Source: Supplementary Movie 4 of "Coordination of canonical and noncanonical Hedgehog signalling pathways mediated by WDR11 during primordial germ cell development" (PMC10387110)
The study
The authors ask what the protein WDR11 does in mouse primordial germ cells (PGCs, the precursors of eggs and sperm) and in the somatic cells around them, and how this relates to Hedgehog signalling and primary cilia.

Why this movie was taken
It is one of a set comparing feeder layers. Genital ridge cells from E10.5 StellaGFP+/+ embryos, wild type for Wdr11, were plated on NIH3T3/Cas9 mouse fibroblasts treated with mitomycin C so that they do not divide. Here the feeder carries the Wdr11-RC mutation, the mouse version of a human variant (p.Trp595Arg) found in a kidney cancer patient. Green is GFP driven by the Stella promoter and marks PGCs; the grey image, apparently transmitted light, shows the other cells. Single panel, laser scanning confocal, 37 °C. Methods give one frame every 15 min; total duration is given as 10 h in one place and 16 h in another. No clock or scale bar is visible in the first or last frame.

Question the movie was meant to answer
How do wild-type PGCs move on a feeder layer with this mutation?

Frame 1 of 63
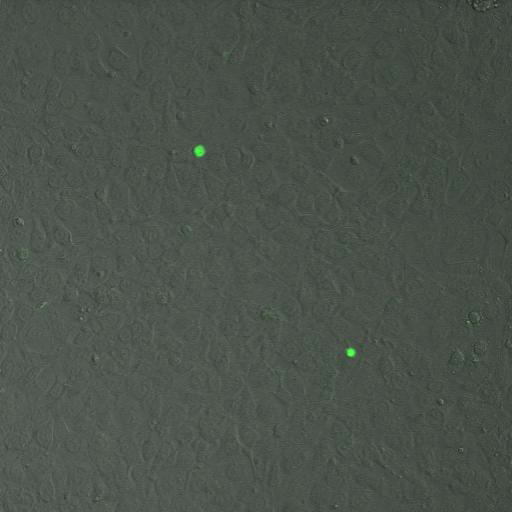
The two Stella-GFP-positive primordial germ cells (PGCs) are round and compact, with no clear protrusion, so neither yet shows the front and rear of a crawling cell. That fits cells that have recently settled, or are pausing; one frame cannot show whether they can move. Around them the fibroblast feeder forms a nearly continuous sheet of flat, spread cells with visible nuclei, the surface the PGCs must crawl on or between. Genital ridge somatic cells were plated too, but cannot be told apart from feeder cells here. A few weakly fluorescent patches are too dim and irregular to count as PGCs and are probably autofluorescence or dying cells.

In the mouse embryo, PGCs around E10.5 are completing their migration from the hindgut to the genital ridges. They move actively, extending actin-driven protrusions, and depend on somatic neighbours for adhesion, survival and guidance, including Kit ligand and CXCL12. Hedgehog signalling, which in mammals relies largely on primary cilia, may also contribute, and WDR11 has been linked to both.

Here the PGCs are wild type and the feeder carries the mutation, so altered movement would point to a defect in the somatic environment, once compared with PGCs on normal feeders.

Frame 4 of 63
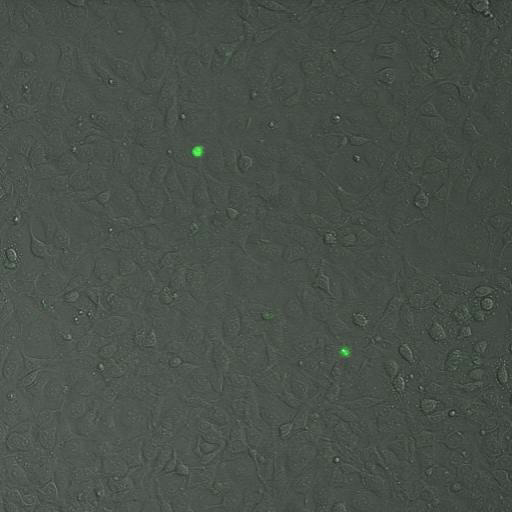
Neither PGC has begun sustained crawling in about 45 min (at one frame per 15 min), but the two now behave differently. The upper PGC stays round and almost in place. The lower one loses its even outline, becoming slightly elongated and then lobed, while its GFP turns patchy with a small bright spot. It shifts by about half a cell diameter but partly doubles back on the way, so this is jostling rather than directed travel. The shape change could be cortical actomyosin pushing out short protrusions or blebs as the cell probes the feeder. Early damage is also possible, because uneven GFP can accompany blebbing and condensation in a dying cell; later frames should separate these.

More rounded, granular cells stand out in the surrounding layer, one of them near the lower PGC. Some may be retracting or dying, or be loosely attached genital ridge cells, although a focus shift probably accounts for part of this change.

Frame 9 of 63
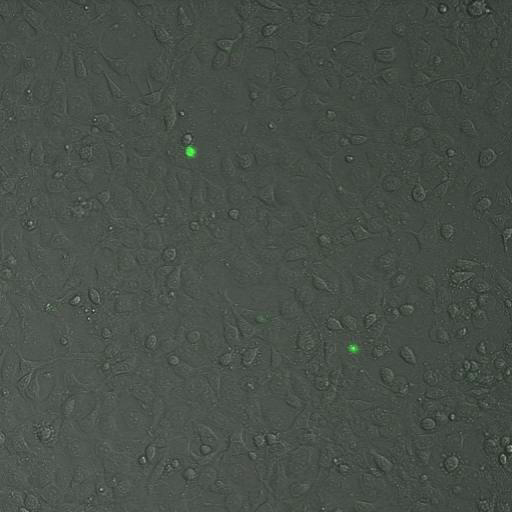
Both PGCs are now shifting slightly, but neither has become a persistent crawler. Over about 75 min the round PGC creeps roughly half a cell diameter without visibly elongating. The lobed PGC moves somewhat farther, mostly in one step midway, followed by a partial retreat and a small advance. They move in different directions while fixed feeder features stay in place, so stage drift is not responsible. Weak or short-lived adhesion, with brief actomyosin-driven protrusions, could produce such halting movement, as could pushing by neighbours.

The lobed PGC keeps its GFP and its size while its outline keeps changing, which argues against rapid lysis. Its persistent bright spot still leaves slow damage possible.

Across the surrounding layer, more cells become rounded or granular, including next to both PGCs. Because this builds over successive frames, focus alone is a less likely explanation than I suggested. Feeder retraction, perhaps from mitomycin or imaging stress, is plausible and would weaken the PGCs' substrate; the mutation's contribution cannot be judged without control feeders.

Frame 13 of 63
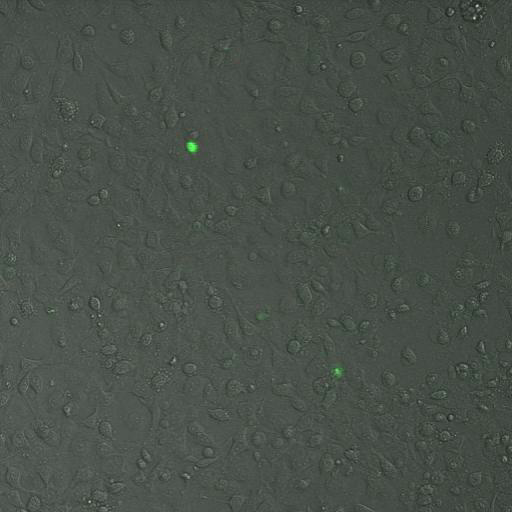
The lobed PGC makes its largest displacement so far, but in a burst rather than a steady crawl. After a hop of nearly one diameter and a pause, it jumps about two and a half cell diameters within one 15-minute interval, then slips back by nearly one. Landmark feeder cells stay put, so the cell itself has moved. It may have lost a weak attachment, drifted just above the sheet and begun to settle again; active crawling or carriage by a contracting neighbour is also possible, and no leading protrusion is visible.

From that jump onward its GFP is dimmer and ragged, keeping a small bright spot. A cell lifted partly out of the confocal plane would look like this, which fits detachment; loss of GFP or fragmentation remains possible. The other PGC stays bright and creeps less than half a cell diameter, becoming slightly oval at the end, perhaps an early sign of polarity.

More neighbouring cells are rounded, some with bubbly, bleb-like edges, which suggests strong cortical contraction or dying cells and a changing substrate.

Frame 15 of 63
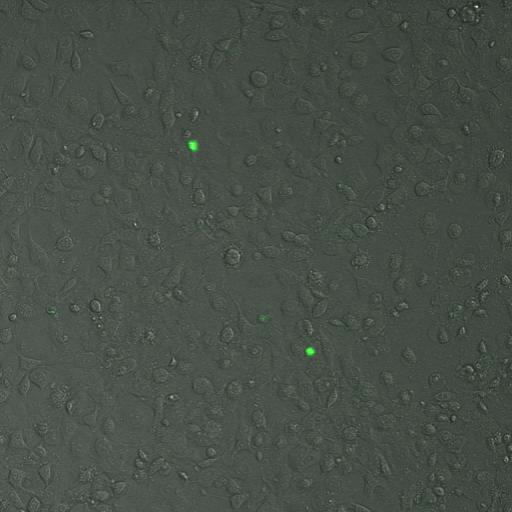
The lobed PGC makes a second burst, about as large as the last, and comes out of it looking healthy. It covers roughly two and a half cell diameters within one 15-minute interval, then almost stops and rounds up, while neighbouring landmarks hold position. Its GFP is back to its starting level and even again by the end of the jump, too quickly for new synthesis, so GFP loss or fragmentation is unlikely; the cell had more likely left the confocal plane. If a PGC is 10–15 µm across (my assumption, as there is no scale), the jump exceeds 100 µm/h, above the mean maximum of about 66 µm/h reported for wild-type PGCs in younger, E7.5 embryos [PMC3188585]. Detachment, drift and resettling therefore explain the two bursts at least as well as crawling, although the motion itself falls between frames.

The other PGC barely moves and its slight oval shape does not develop further, so polarity is not established.

Rounded, bleb-edged cells appear while others lose their blebs. Some are left as smaller, compact granular bodies, and one large cell away from the stationary PGC fades to a faint round outline. Shrinkage after blebbing resembles cell death more than respreading, but the faded cell may have detached or flattened.

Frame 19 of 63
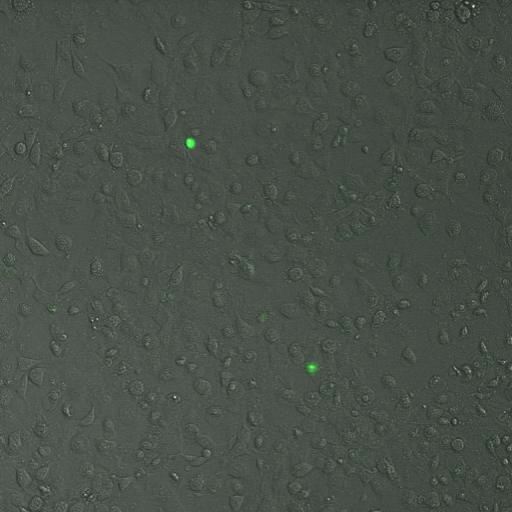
The formerly lobed PGC switches from bursts to slower, more sustained movement, netting about one and a half cell diameters in roughly an hour. It advances about half a diameter, stalls, then takes two similar steps in nearly the same direction. This steadier progress fits active crawling better than random jostling, although no clear leading edge is visible and neighbours could still push it. As it moves, its GFP again becomes dimmer and ragged around a bright core. Because this pattern reversed before, spreading, blebbing or a change in height is more likely than GFP loss, though damage is not excluded.

The other PGC stays bright, shifts only about a third of a diameter and shows no stable polarity.

Between the two PGCs, a large rounded, bleb-edged cell draws out into a spindle, then becomes smaller and granular with a separate small body beside it. It does not spread back into a flat cell, so this looks more like a blebbing cell shrinking and shedding material, probably dying, than one re-adhering. The dim fluorescent patch near the moving PGC stays fixed.

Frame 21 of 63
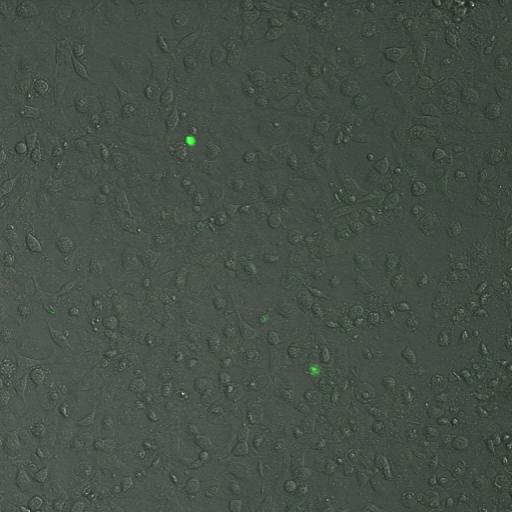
The faster PGC's run of steadier movement has stalled: over about 30 minutes it advances only about a quarter of a cell diameter, nearly all in the first 15 minutes. Its directional movement was therefore brief, and this weakens my earlier reading of sustained crawling. Its GFP is now dimmer and more ragged, with uneven edges around a brighter core. The cell may be blebbing or probing with short protrusions without gaining traction, or sitting partly out of the confocal plane. Damage remains possible, and recovery of an even signal, as happened before, would argue against it.

The other PGC remains bright and compact. It shifts about a third of a diameter in the first 15 minutes, then partly reverses. A granular, bleb-edged cell appears right beside it in the second 15 minutes, on the side the PGC had just moved away from, yet the PGC then moves slightly back toward it. Visible rounding of a neighbour therefore does not simply push a PGC, although contraction before the blebs showed could have helped the first shift. Elsewhere more cells round up, so the surrounding layer keeps changing.

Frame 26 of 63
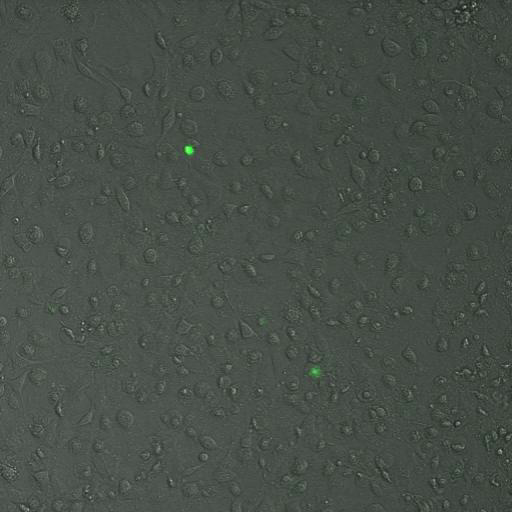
The two PGCs swap roles over this 75 minutes. The bright, compact PGC, until now the slower one, makes its clearest directed move: it creeps about three quarters of a cell diameter in a nearly constant direction during the first 45 minutes, then almost stops. This reverses its slow drift of the previous hours and brings it back over ground it had left, so it is not new exploration. It stays round with even GFP and shows no visible leading protrusion, so it may be crawling on short or thin contacts. Over the same period the granular cell beside it loses its blebs and fades to a smaller, compact body; its shrinkage could have opened space or pulled the PGC along. A small GFP-negative body stays against the PGC's trailing side as it moves. One has been there since a blebbing cell shrank next to the PGC at about 2 h, so it is probably the remnant of that cell or a bound somatic cell, and the two travel together.

The formerly faster PGC is now essentially parked, with only small shifts that reverse. Its GFP remains dim and ragged and has not regained the even signal seen after the second burst. Prolonged raggedness with lost motility makes damage more plausible, though lying partly out of focus could also explain the signal. New granular cells near the mobile PGC show that the feeder layer is still changing.

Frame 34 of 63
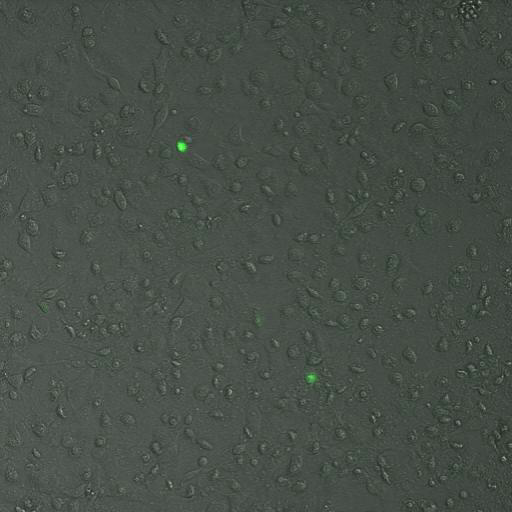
The two PGCs keep different styles of movement. Over about two hours, the bright, compact PGC resumes a slow creep of somewhat over half a cell diameter, but in a new direction that turns partly back against its previous advance. It therefore shows no lasting directional bias. It stays round, with the small GFP-negative body still at its side, which strengthens the idea that they are attached. Several cells on one side of it shift by a similar amount in the same direction while those on the other side do not, so a locally contracting patch of the layer may be carrying it.

The ragged PGC first drifts slightly one way, then moves most of a diameter roughly the opposite way within about 15 minutes. Its GFP becomes more compact and brighter at that step, fades, then partly recovers. This weakens my leaning toward damage and fits changing cell shape or height, though its outline is still uneven.

Much of the flat sheet seen at the start has by now given way to separate, compact or granular bodies with smooth gaps between them, so the PGCs probably have less spread-cell surface to grip. The dim fluorescent patch between the PGCs elongates, and another, in a tapered cell, has shifted. These may be autofluorescent cells rather than only debris.

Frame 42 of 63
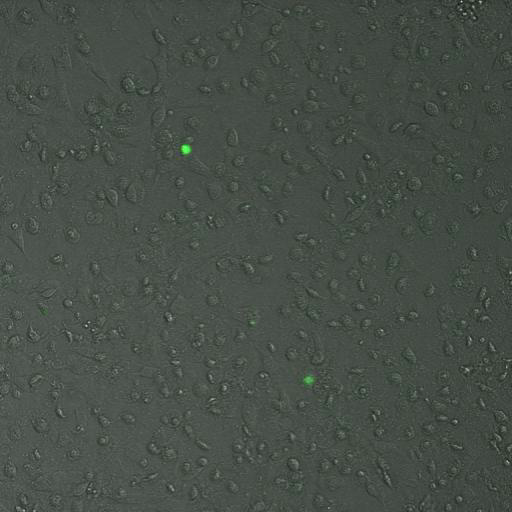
Both PGCs stay in a low-mobility state through these two hours. The compact PGC drifts only about half a cell diameter in small steps, largely undoing its previous drift, and stays round with bright, even GFP and no front or rear. Such reversals fit undirected wandering. The GFP-negative body remains beside it whichever way it drifts, so attachment still seems likely. A granular, bleb-edged cell appears next to this PGC midway through, after the drift had begun, so a push from that cell cannot explain all the movement.

The ragged PGC makes a brief shift of less than half a diameter, then mostly returns. Its GFP persists around a bright core, arguing against lysis, but it has not regained an even outline; weak traction, blebbing or slow damage all remain possible.

Somatic or feeder cells keep changing: a large bleb-edged cell rounds up beyond the compact PGC while a nearby spindle cell flattens, so some cells are contracting while others still adhere. The dim fluorescent patch between the PGCs shifts and becomes more compact, as a living or a condensing cell could.

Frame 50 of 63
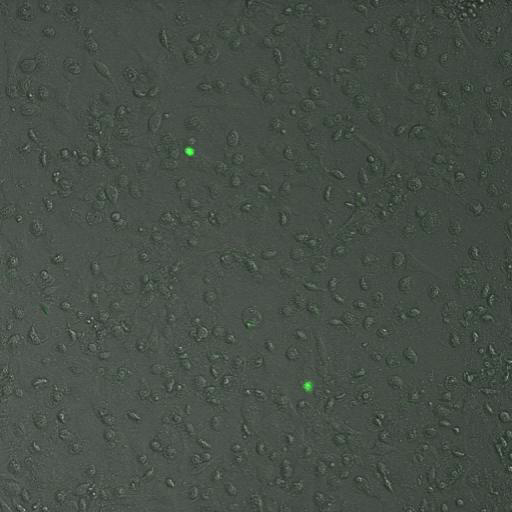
Both PGCs stay in the low-mobility state over about two hours. The compact PGC drifts less than half a cell diameter and stays round, with bright, even GFP. The small GFP-negative body shifts with it, strengthening the case for attachment. The granular cell beside this PGC loses its blebs early but remains as a compact body while the drift continues, so neither change obviously drives the other.

The ragged PGC rocks back and forth by about a third of a diameter for the first 45 minutes, then makes smaller steps, netting about half a diameter. Rocking in place fits probing with poor traction, or a loosely held cell. Its GFP ends rounder and brighter, which weakens the case for progressive damage and fits retracted protrusions or a return to focus.

The dim patch between the PGCs now forms a crescent along one side of a large, rounded cell. A vacuole may be displacing its cytoplasm, or it may hold engulfed fluorescent material; autofluorescence also remains possible. The bleb-edged cell beyond the compact PGC collapses into a small granular body rather than respreading, and another cell nearby rounds up, blebs and becomes a compact two-lobed body. This sequence is typical of dying cells, although the thinned spindle cell between them regains its contrast and is probably still alive and attached.

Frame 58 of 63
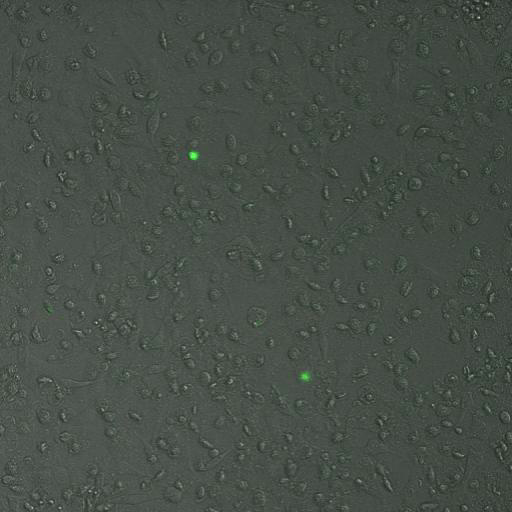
The ragged PGC briefly regains some mobility, while the compact PGC keeps to a slow drift. Over about two hours the ragged cell nets nearly one diameter: little at first, then small steps, with well over half the distance covered in one 30-minute stretch in the second half of the interval. Its nearest feeder landmarks barely shift, so intermittent crawling on weak contacts, or sliding of a loosely held cell, is more likely than carriage by the sheet, though no leading protrusion is visible. Its GFP turns ragged and dimmer again, so the rounder, brighter state was temporary; continued movement still argues against lysis.

The compact PGC nets about half a diameter, staying round and bright with its small GFP-negative body alongside. In the second hour several close neighbours shift the same way, mostly by less, so its drift may be partly passive.

The large rounded cell between the PGCs persists, but its fluorescent crescent shrinks to small spots, favouring engulfed or redistributed material over a stable rim. A nearby bleb-edged cell breaks up into a cluster of small pieces late on, the clearest sign here that at least some blebbing cells die.

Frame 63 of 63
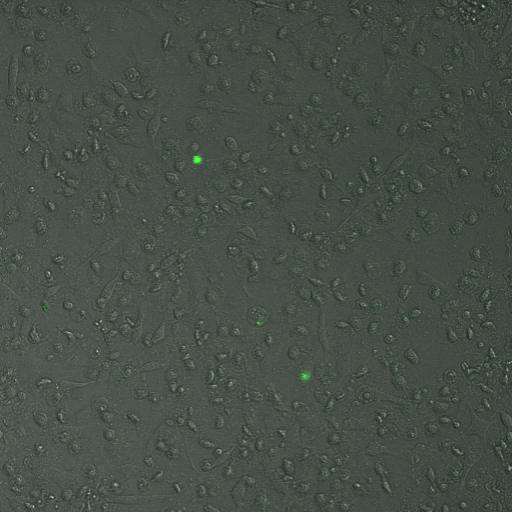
Both PGCs keep their GFP to the end of the recording, but neither migrates. Over this last 75 minutes the compact PGC nets about half a cell diameter in small, same-direction steps, staying round and bright, with its GFP-negative body following. Some close neighbours shift in other directions, which weakens my suggestion that the deforming layer carries it; slow crawling on short contacts is plausible, though local pulling remains possible. The ragged PGC is restless rather than still: it steps about a quarter of a diameter every 15 minutes, out and back, and finishes almost where it began. Its GFP dips to about its dimmest since the first burst and then partly recovers, which fits probing, blebbing or a change in height without lasting traction, and cannot exclude slow damage.

The large rounded cell between them keeps its fluorescent spots and looks more granular. Several spindle-shaped cells become clearer around midway, partly perhaps through focus, so some attached cells survive. Most of what was a flat sheet is now compact bodies and fragments, leaving the PGCs a poor surface to crawl on.

Overall, these wild-type PGCs move intermittently, without sustained migration, on the mutant feeder. Two cells on one deteriorating feeder cannot show that the mutation is the cause.

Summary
Wild-type PGCs need traction and cues from somatic neighbours to migrate; here, Wdr11-mutant fibroblasts supply most of that surface. Both Stella-GFP-positive PGCs started round, among flat, spread feeder cells. At 15 min per frame the movie lasts about 15.5 h, matching the 16 h figure. One PGC became lobed within 45 min, made two jumps of about two and a half cell diameters in 15 min each (near 2.5–3.25 h), then moved more slowly until about 5 h (frame 21). Its GFP dimmed at the first jump and recovered fully at the second, as if it had come loose and resettled. Afterwards it mostly rocked back and forth, with ragged but persistent GFP, ending four to five diameters from its start. The other stayed bright and compact, wandered up to about one and a half diameters away, reversed direction several times, and finished within one diameter of its origin. Meanwhile the feeder deteriorated: from the first hours, cells rounded and blebbed, then mostly shrank to compact bodies or fragments, until little of the flat sheet was left. Contraction and blebbing are known features of apoptosis [PMC12384366], so many of these cells were probably dying, although no death marker was used. Some spindle cells stayed attached. Neither PGC showed a stable leading edge.

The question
On this mutant feeder, the two wild-type PGCs move intermittently with little persistence. The jumping cell covered most of its net distance by frame 21, and its path doubled back; the compact cell wandered with little net gain. The movie does not show reduced movement by itself. In the matching wild-type-feeder movie, three PGCs also stayed local, averaging about 0.1–0.2 diameter per 15 min; the two here averaged about 0.1 and 0.3, the second raised by its two jumps. No wild-type-feeder PGC jumped as far. The clearer contrast is the feeder: the sheet in the wild-type and Wdr11-knockout movies stayed largely spread, while this one broke up. The knockout result makes simple loss of WDR11 an unlikely sole cause, so culture condition is a strong alternative, and altered PGC movement could be secondary to a failing substrate. Many more PGCs on several healthy, matched feeders are needed. Nothing here reports Hedgehog signalling or cilia directly. In earlier work on PGCs cultured with their somatic neighbours, Hedgehog agonists raised random motility and antagonists reduced it [PMC7181751].

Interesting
First, the two PGCs behave differently on one feeder: one jumps and reshapes, the other stays compact. This could mean different local adhesion, maturation or health. The difference is clear, its cause unknown. Imaging every 1–2 min in three dimensions, with membrane and cell-death reporters, would separate crawling, detachment, blebbing and damage.

Second, a small GFP-negative body stays beside the compact PGC from about 2 h, when a blebbing cell shrank next to it, and follows it to the end. It is probably the remnant of that cell, though a bound living somatic cell is possible. Their association is fairly certain, the identity not. Membrane and nuclear labels, with a somatic-lineage marker, would identify it.

Third, a large rounded cell between the PGCs carries fluorescence that changes from a crescent to spots. This may be engulfed PGC material or autofluorescence; I have low confidence in either. Spectral imaging, lysosome labelling and a GFP-free control would test this.

